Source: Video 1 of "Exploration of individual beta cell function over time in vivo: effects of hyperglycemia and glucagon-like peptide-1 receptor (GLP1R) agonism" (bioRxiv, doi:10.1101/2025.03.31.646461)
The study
The authors image calcium in single beta cells of mouse pancreatic islets, in culture and after grafting into the anterior chamber of the eye, and ask how individual cells behave over time, under metabolic stress and with a GLP-1 receptor agonist.

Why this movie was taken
It is listed as the in vitro recording of an islet isolated from an Ins1Cre:GCaMP6f fl/fl mouse, held at constant 11 mM glucose. Only beta cells express the calcium sensor GCaMP6f (green, brighter when calcium rises); nuclei appear as dark shadows. Islets in this experiment also received adenoviral PA-mCherry for later photolabelling; no red channel is shown. One panel, confocal, labelled Day-0. Acquired at 6 Hz; the printed clock runs from 0 to 714.88 s, so the frames shown are roughly 1.9 s apart. Scale bar 25 µm. Unsure: file caption and order point to Video 1, but the Day-0 label and 12 min length could also fit a grafted islet imaged in vivo (Videos 5, 8 or 9).

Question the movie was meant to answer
How does calcium change over time in individual beta cells across the islet, and do cells differ in when they respond?

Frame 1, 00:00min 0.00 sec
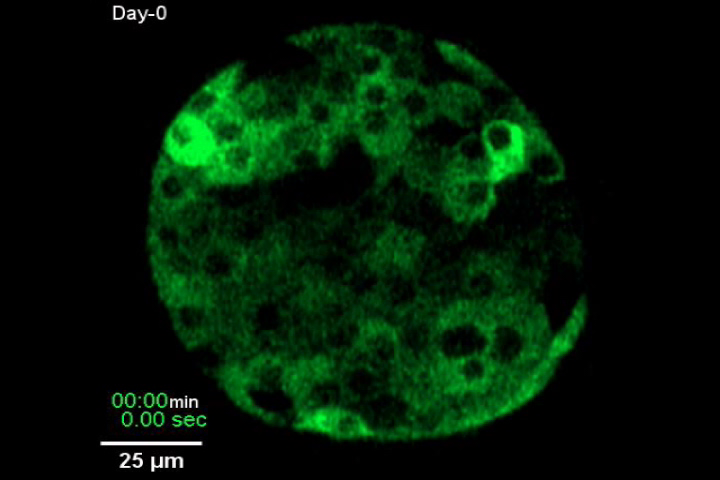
This islet is a mini-organ of mostly beta cells, each turning glucose into an electrical and then a secretory signal. From other work, glucose metabolism raises ATP, which closes K-ATP channels. The membrane then depolarizes, voltage-gated calcium channels open, and the calcium that enters triggers insulin exocytosis. Connexin-36 gap junctions pass depolarization between neighbours. In mouse pancreas slices at 12 mM glucose, calcium pulses last about 2 s and travel at roughly 90 µm/s (PMC3855743), so a pulse could cross this islet, about 110 µm wide, in little more than a second. The recording asks how closely cells share each pulse, and whether some consistently respond earlier.

At this instant two cells on opposite flanks near the rim stand out, with raised tissue around and between them, while the rest is dim. They may be caught in a calcium rise, or simply carry more sensor; only their behaviour over time can separate these. The sensor stays in the cytoplasm, leaving nuclei as dark holes, clearest in the bright cell whose cytoplasm forms a ring. Larger unlabelled gaps probably hold non-beta cells, vessel spaces or tissue outside the focal plane. The paper's photolabelling video shows this same islet in its culture experiment, so it is isolated rather than grafted.

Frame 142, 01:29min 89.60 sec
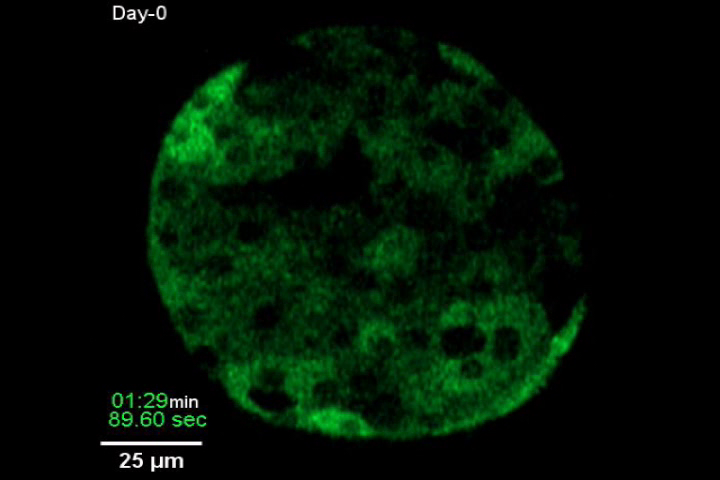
Beta cells fire brief calcium pulses over and over, some shared across the plane and some limited to one side. The mean signal rises more than 25% in 23 of the 71 sampled moments, usually every 2.6 to 5 s, and most pulses are gone 1.3 s later. Large shared rises come near 69 and 82 s; at 82 s the flank group, the ringed cell, the center and the tissue around the large holes are all raised. Others are local: at 2.6 s the large-hole side and lower rim fire while the flank rests, at 14 s the large-hole side dominates, and at 41 s the flank side fires with the large-hole side near rest. The quiet moment at 90 s is one trough among many.

Bursts of voltage-gated calcium entry probably make the pulses, with gap junctions deciding how far each spreads. The flank cell's reversible flares show real calcium change, but its brighter resting signal may reflect more sensor or higher basal calcium.

The largest hole, about 12 by 7 µm, exceeds the nuclei around it and is probably an unlabelled cell or a vessel space.

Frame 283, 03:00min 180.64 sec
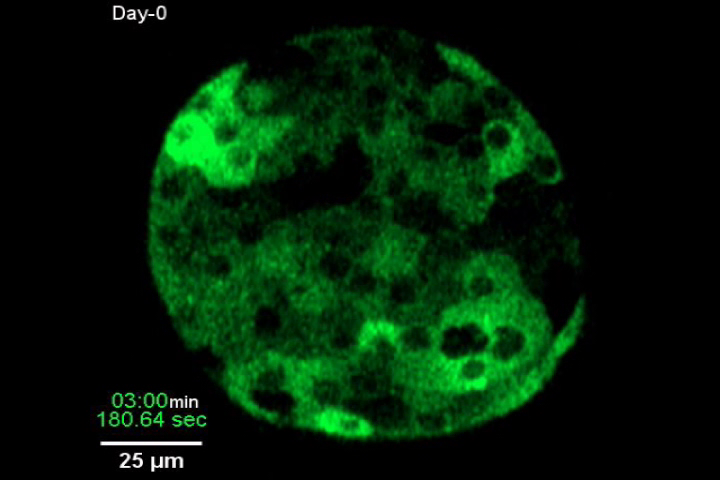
The islet keeps pulsing every few seconds, and more of its pulses now recruit both sides together. The mean signal is more than 25% up in 27 of 71 sampled moments, with no interval longer than about 6 s between them, and in most of these the flank side and the large-hole side rise in the same sample. Strong shared pulses come near 96, 120, 134 and 155 s. Each is brief: the islet is usually back near its trough 1.3 s later.

Near 169 to 171 s the flank rises modestly first, and one sample later the tissue around the large holes fires strongly while the flank has returned to rest. That order fits a wave crossing the islet, though two separate local bursts would look the same. From then on the large-hole tissue also stops returning to its former trough, which sits roughly 40% higher for the next several seconds. Calcium is probably not fully cleared there between pulses. At 181 s the flank group, the ringed cell and the hole borders are high together.

Gap junctions probably align the shared pulses, with potassium currents ending each burst and pumps clearing calcium.

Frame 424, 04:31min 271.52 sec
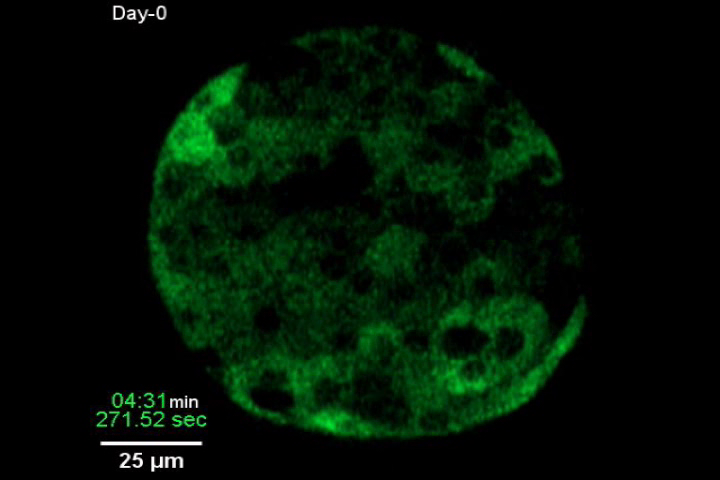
Fast pulsing continues without a pause, and which side takes part changes from one pulse to the next. The mean signal is raised in 26 of 71 sampled moments, with shared peaks near 184, 206, 214, 223 and 235 s. Near 210 s the large-hole side and its adjacent rim fire alone. At about 234 s the flank side and ringed cell are already up while the large-hole side is at rest, and 1.3 s later the whole plane is high, so this rise began on the flank side.

In other work, coupled waves cross an islet this size (about 110 µm) in a second or two (PMC3855743), so a sample at one moment can catch a wave partway. Yet most one-sided pulses have the other side low both 1.3 s before and 1.3 s after, which favours bursts that stay local, unless the wave passed between samples. Regional differences in metabolism or coupling could cause this.

The raised trough around the large holes declines gradually, approaching its earlier level by about 270 s. This is slower than any pulse and suggests a separate, slower change in calcium handling or excitability there.

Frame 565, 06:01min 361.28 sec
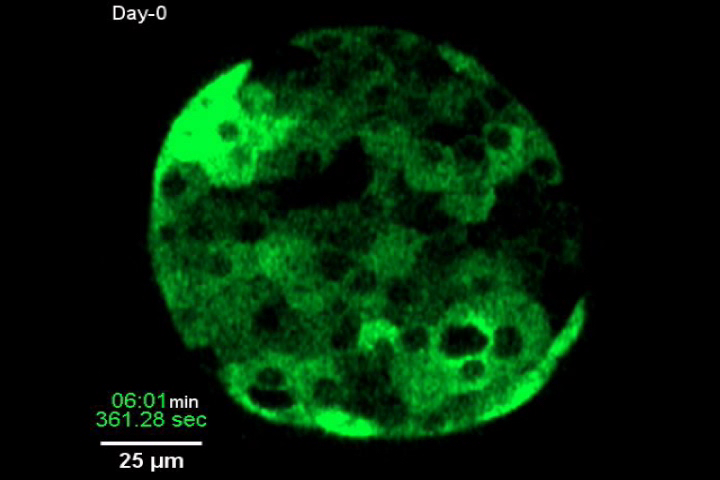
The islet goes on pulsing throughout this interval, with many weaker rises on the flank side between the large shared ones. Most of the plane is up near 275, 300, 311, 328, 359 and 361 s, and the flank group saturates in several of these. Sampled moments between pulses look quiet, but the longest stretch without a clear rise in the mean signal is only about 10 s. Eleven samples show the flank side raised alone, against four for the large-hole side, so the balance here tilts toward the flank.

The large-hole side still fires alone at 346 s. At 357 s it is slightly raised, and 1.3 s later the flank saturates together with most of the plane; this weak head start on one pulse is too little to name a leader. By 361 s, after another trough, the flank group, the hole borders and the rim are high together.

Shared pulses probably spread by gap junctions, while local ones fail to bring the rest of the tissue to threshold. The intervals of seconds fit rapid recovery of potassium conductance better than slow metabolic recovery.

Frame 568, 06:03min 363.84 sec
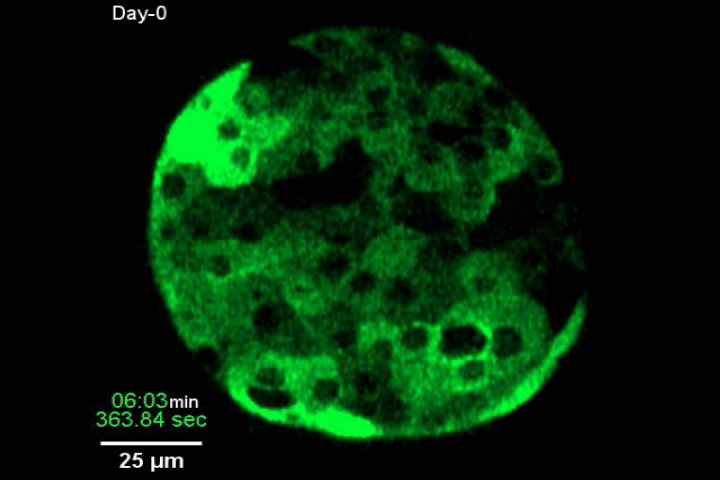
Most beta cells interrupt their calcium rise and fire again within about 2.6 s, so this is another pair in the train of rapid pulses rather than one sustained elevation. At 362.6 s GCaMP6f signal drops to its trough across the plane, even in the flank group, and by 363.8 s it is high again. The second pulse is not a copy of the first: the lower rim cell and the ringed flank neighbour come back brighter, while a small cell beside the large holes returns dimmer. The nuclei and gaps keep their positions through the dip, so calcium, not a focus shift, explains it.

Gap junctions probably align these pulses, as electrical bursts open voltage-gated calcium channels together. Potassium currents may end each burst, and rapid calcium clearance lets the signal fall between bursts. In mouse pancreas slices at 12 mM glucose, calcium pulses and the electrical bursts beneath them last about 2 s (PMC3855743), which matches this pace. Which cell leads remains unresolved, because a crossing wave would take about as long as the gap between samples.

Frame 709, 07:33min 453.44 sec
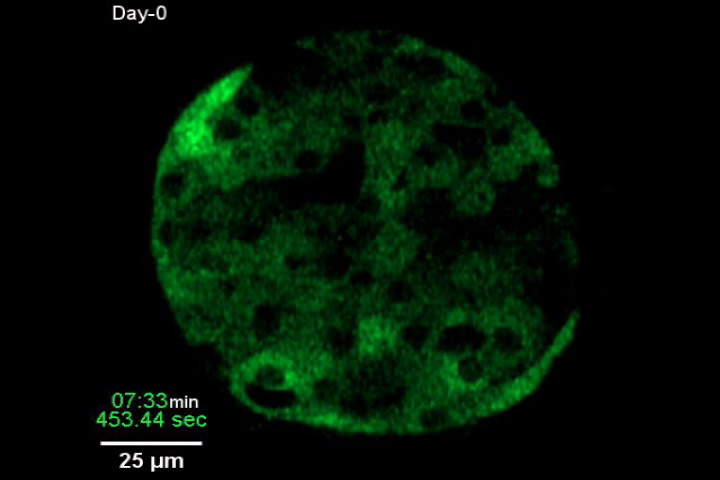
The flank group enters a more active state: its pulses saturate repeatedly, and between them its signal no longer returns to the former trough, staying roughly 25 to 35% higher from about 370 s. Tissue around the large holes shows no such lift, so residual calcium probably builds up in the flank alone, although slow focal drift may add a little. Near 371 s the flank side and the ringed cell fire strongly while the large-hole side rises only modestly; 390 and 402 s bring broad pulses.

Plane-wide pulses then thin out, with about 15 s between those near 417 and 433 s, while either side fires small bursts of its own. The large-hole side fires alone at 420 and 438 s. At 439 s a single rim patch of about 15 by 18 µm, one large cell or two neighbours, more than triples its signal while everything else is at rest, and is nearly back 1.3 s later. Such a solitary burst shows that depolarization need not spread, perhaps because coupling there is weak.

At about 442 s nuclei and the central gap change outline together within one sample and stay changed, so the focal plane has shifted. The lower rim cell's lower resting signal afterwards is therefore not evidence of calcium loss.

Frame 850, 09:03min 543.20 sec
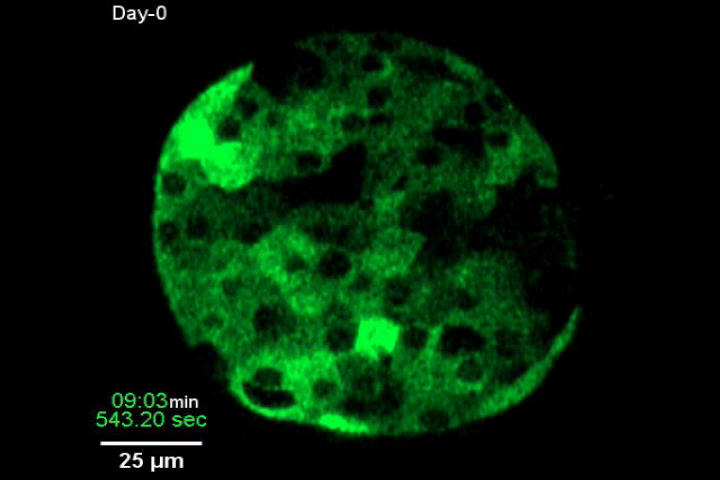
Calcium pulses keep recurring every few seconds, and each recruits a different set of beta cells. The mean signal is raised in 23 of 70 sampled moments. Activity is weakest from about 470 to 484 s, when only small rises occur. At 484 s the large-hole side, lower rim and lower-center polygonal cell then fire strongly while the flank stays near rest. At 493 s nearly the whole plane joins, and at 514 and 543 s the flank saturates with the center. Between these, the large-hole side fires without the flank at 506 and 519 s, and the flank side fires without the large-hole side at 526 s.

Sensor content cannot explain why the flank, bright at rest, misses some pulses. Regional excitability or refractoriness probably gates recruitment through gap junctions.

The optical section keeps its new position throughout. The polygonal cell now lies more fully in the plane, which makes its participation easier to see, and the lower rim cell still pulses from a dimmer resting level. Resting brightness in either cell cannot be compared with its earlier value.

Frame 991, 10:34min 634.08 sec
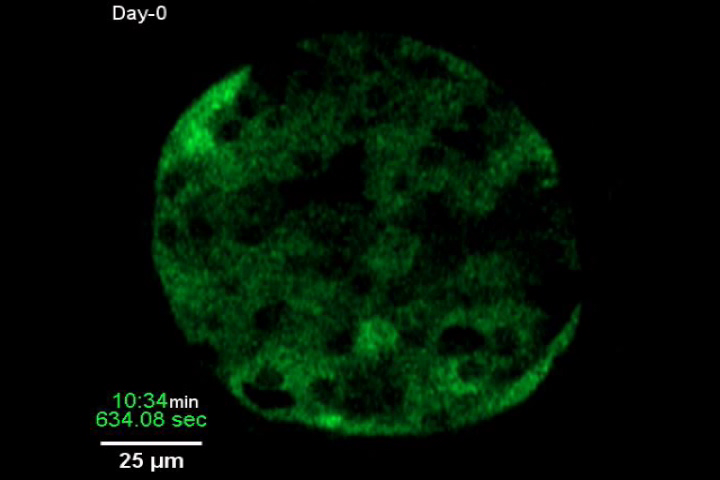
The balance of pulsing tips toward the large-hole side, which often fires without the flank. Eleven sampled moments show that side raised alone and only three show the flank side alone, the strongest such bias so far. Clear cases come near 562, 587, 596 and 610 s, when the hole borders and adjacent rim rise, often with the polygonal cell, while the flank stays near its trough. At 605 s the same cells are high and the flank is only modestly raised.

Shared pulses still occur between these. Most of the plane fires near 557, 569, 575, 578 and 624 s, and the flank saturates at 557 and 578 s. The islet therefore has no long rest here; low moments such as 574 and 589 s are troughs between pulses.

The large-hole side may recover excitability sooner at this stage, perhaps through faster K-ATP closure, or coupling between the two sides may be weak enough for many bursts to die out on the way. The polygonal cell joins pulses of either kind, which suits its position between the two groups, though its brighter resting signal makes its participation easier to see.

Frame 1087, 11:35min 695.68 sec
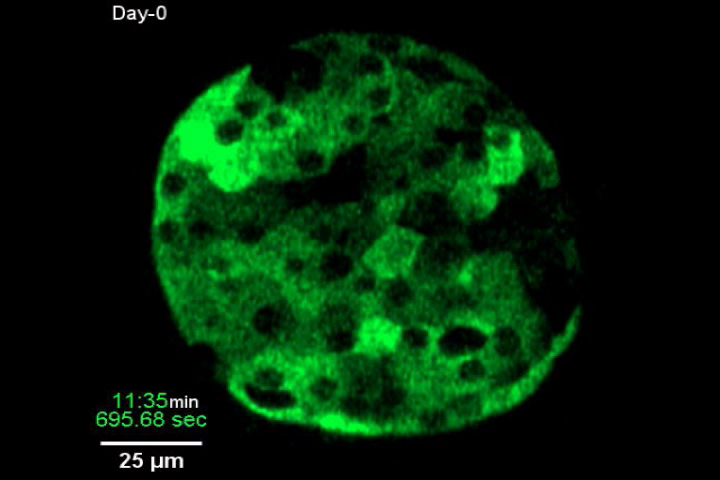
Most beta cells keep firing shared pulses, with no long rest. The mean signal is raised in 16 of 48 sampled moments, including strong plane-wide pulses near 635, 642, 662, 673 and 696 s, and no stretch longer than about 9 s lacks one. The pulse near 673 s spans two samples and changes shape between them: at 672.6 s the flank and lower rim are already high, and 1.3 s later the central and lower-center polygonal cells, the ringed cell and other cells on its side have strengthened while the lower rim has declined. Activity probably spread across the tissue in that time, as a gap-junction-coupled wave would.

The two sides also still fire apart, with the large-hole side alone near 660 and 676 s. At 696 s the flank group saturates and the ringed cell, both polygonal cells, the borders of the large holes and the lower rim are high too, while tissue just below the central gap rises much less.

In other work, synchronized calcium activity supports pulsed insulin release, which is not measured here. The flank's higher resting signal exaggerates its apparent strength, and saturation hides its true peak.

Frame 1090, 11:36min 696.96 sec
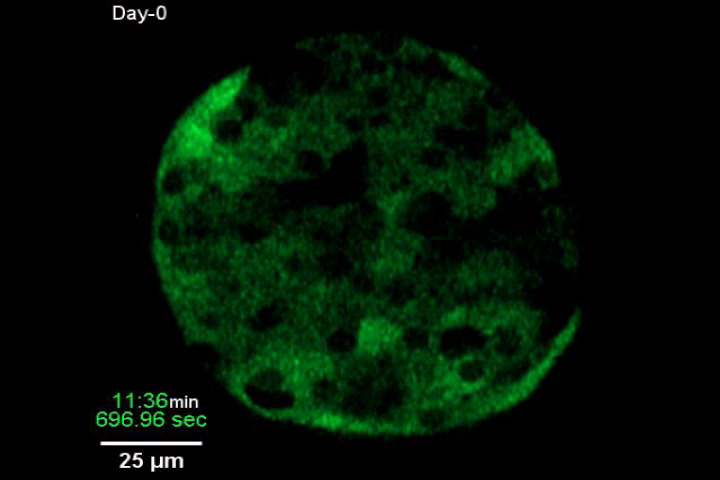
Most beta cells return to their trough within 1.3 s, so this shared pulse ends as abruptly as those before it. The flank group drops from saturation, its inner cells almost to the level of their neighbours, while its outer edge stays moderately bright, as it does at rest. The central polygonal cell fades into surrounding tissue, and the lower-center polygonal cell and lower rim keep the stronger signal they also show between pulses.

Repolarization probably closed voltage-gated calcium channels together across coupled cells, letting pumps clear calcium; GCaMP6f can report a fall this fast. The ringed cell's nucleus fades because the cytoplasm around it has dimmed. The islet outline and the nuclei that remain visible hold their places, so the plane has not shifted and the fall can be read as calcium.

What remains uneven is therefore resting brightness, which may reflect sensor content or basal calcium, rather than cells that stayed active.

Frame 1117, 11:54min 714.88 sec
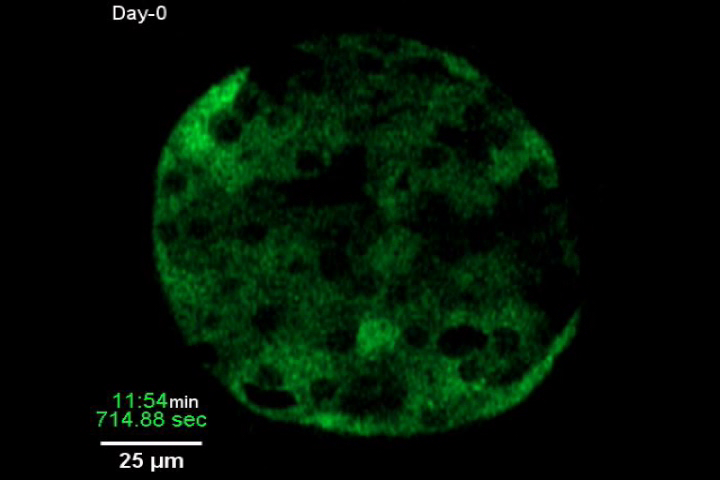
Beta cells pulse in an almost metronomic train to the end of the recording. The plane is raised at 698, 701, 703, 706, 708, 711 and 714 s and falls back to its trough between each, giving about 2.6 s per pulse. Samples 1.3 s apart cannot exclude a still faster rhythm. The dim final moment is one more trough, not an end to activity.

Recruitment differs from pulse to pulse. At 701 s the flank, the ringed cell, both polygonal cells and the lower rim are high. At 706 s the lower-center polygonal cell stays strong while the central one is weaker. At 708 s the large-hole side and its rim lead in strength with the ringed side almost quiet, at 711 s the flank saturates again, and at 714 s the flank side rises while the hole borders are only weakly raised.

The section keeps its position through the train, and nuclei fade only when the cytoplasm around them dims, so these are calcium changes. Bursts of voltage-gated calcium entry, aligned by gap junctions, probably make the pulses, with potassium conductance ending each one. No fixed leader emerges at this sampling.

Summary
Beta cells convert glucose metabolism into calcium signals: in other work, ATP closes K-ATP channels, depolarization opens voltage-gated calcium channels, and calcium triggers insulin release. Gap junctions let neighbours share depolarization. At the stated constant 11 mM glucose, this isolated islet pulsed throughout the recording. Sampled every 1.3 s, the mean signal rose more than 25% about 170 times in 12 minutes, typically 2.6 to 5 s apart; most pulses were gone by the next sample and no gap exceeded about 15 s. This resembles the fast oscillations of mouse pancreas slices, which last about 2 s at 12 mM glucose (PMC3855743). In just over half of active samples both sides of the islet rose together; in the rest either the flank side or the large-hole side rose alone. Slower changes lay beneath the pulses: the trough rose around the large holes from about 170 s and in the flank from about 360 s. One rim patch fired alone at 439 s. The focal plane shifted once, at about 442 s, and stayed shifted. Coupling, regional excitability and potassium-current recovery probably shape this pattern, but none was measured.

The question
Partly. GCaMP6f shows that beta cells share many pulses but differ in which ones they join. Tissue around the large holes and the adjacent rim rise almost as one (correlation 0.96), whereas the large-hole side and the flank agree much less (about 0.5), in every part of the recording. The large-hole side fired alone most often between 543 and 634 s, and the flank side between 272 and 361 s. Who fires first is not resolved: neither side led the other consistently, and at about 90 µm/s a wave would cross this 110 µm islet in roughly one sample. The paper's photolabelling video marks rim cells beside the large holes in this islet as leaders; these samples neither support nor refute that. In another study of isolated mouse islets, leaders lay at the periphery but changed between oscillations (PMC11820133). The full 6 Hz recording could show onset order.

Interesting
First, each side sometimes fired without the other. In about four-fifths of these samples the other side was low both 1.3 s before and after, so they look like local bursts, although a faster wave could slip between samples. I am confident of the regional difference, unsure of its cause. Map onset at 6 Hz, then block gap junctions or measure photobleaching recovery of a dye that passes through them.

Second, slow elevations outlasted the pulses: about 40% around the large holes, fading over more than a minute, and about 30% in the flank, declining over several minutes. I am moderately confident, because each began without a focal step, although slow focal drift may contribute. They could reflect slower metabolic change or incomplete calcium clearance. Imaging an ATP sensor beside calcium, with a calcium-independent reference label, would separate these.

Third, the solitary flash at 439 s more than tripled signal in one patch of rim and recruited no visible neighbour. It could be a weakly coupled beta cell, internal calcium release or a stressed cell. I am confident it happened once, unsure why. Longer recording with a viability dye, and repeating with internal stores emptied, would distinguish these.

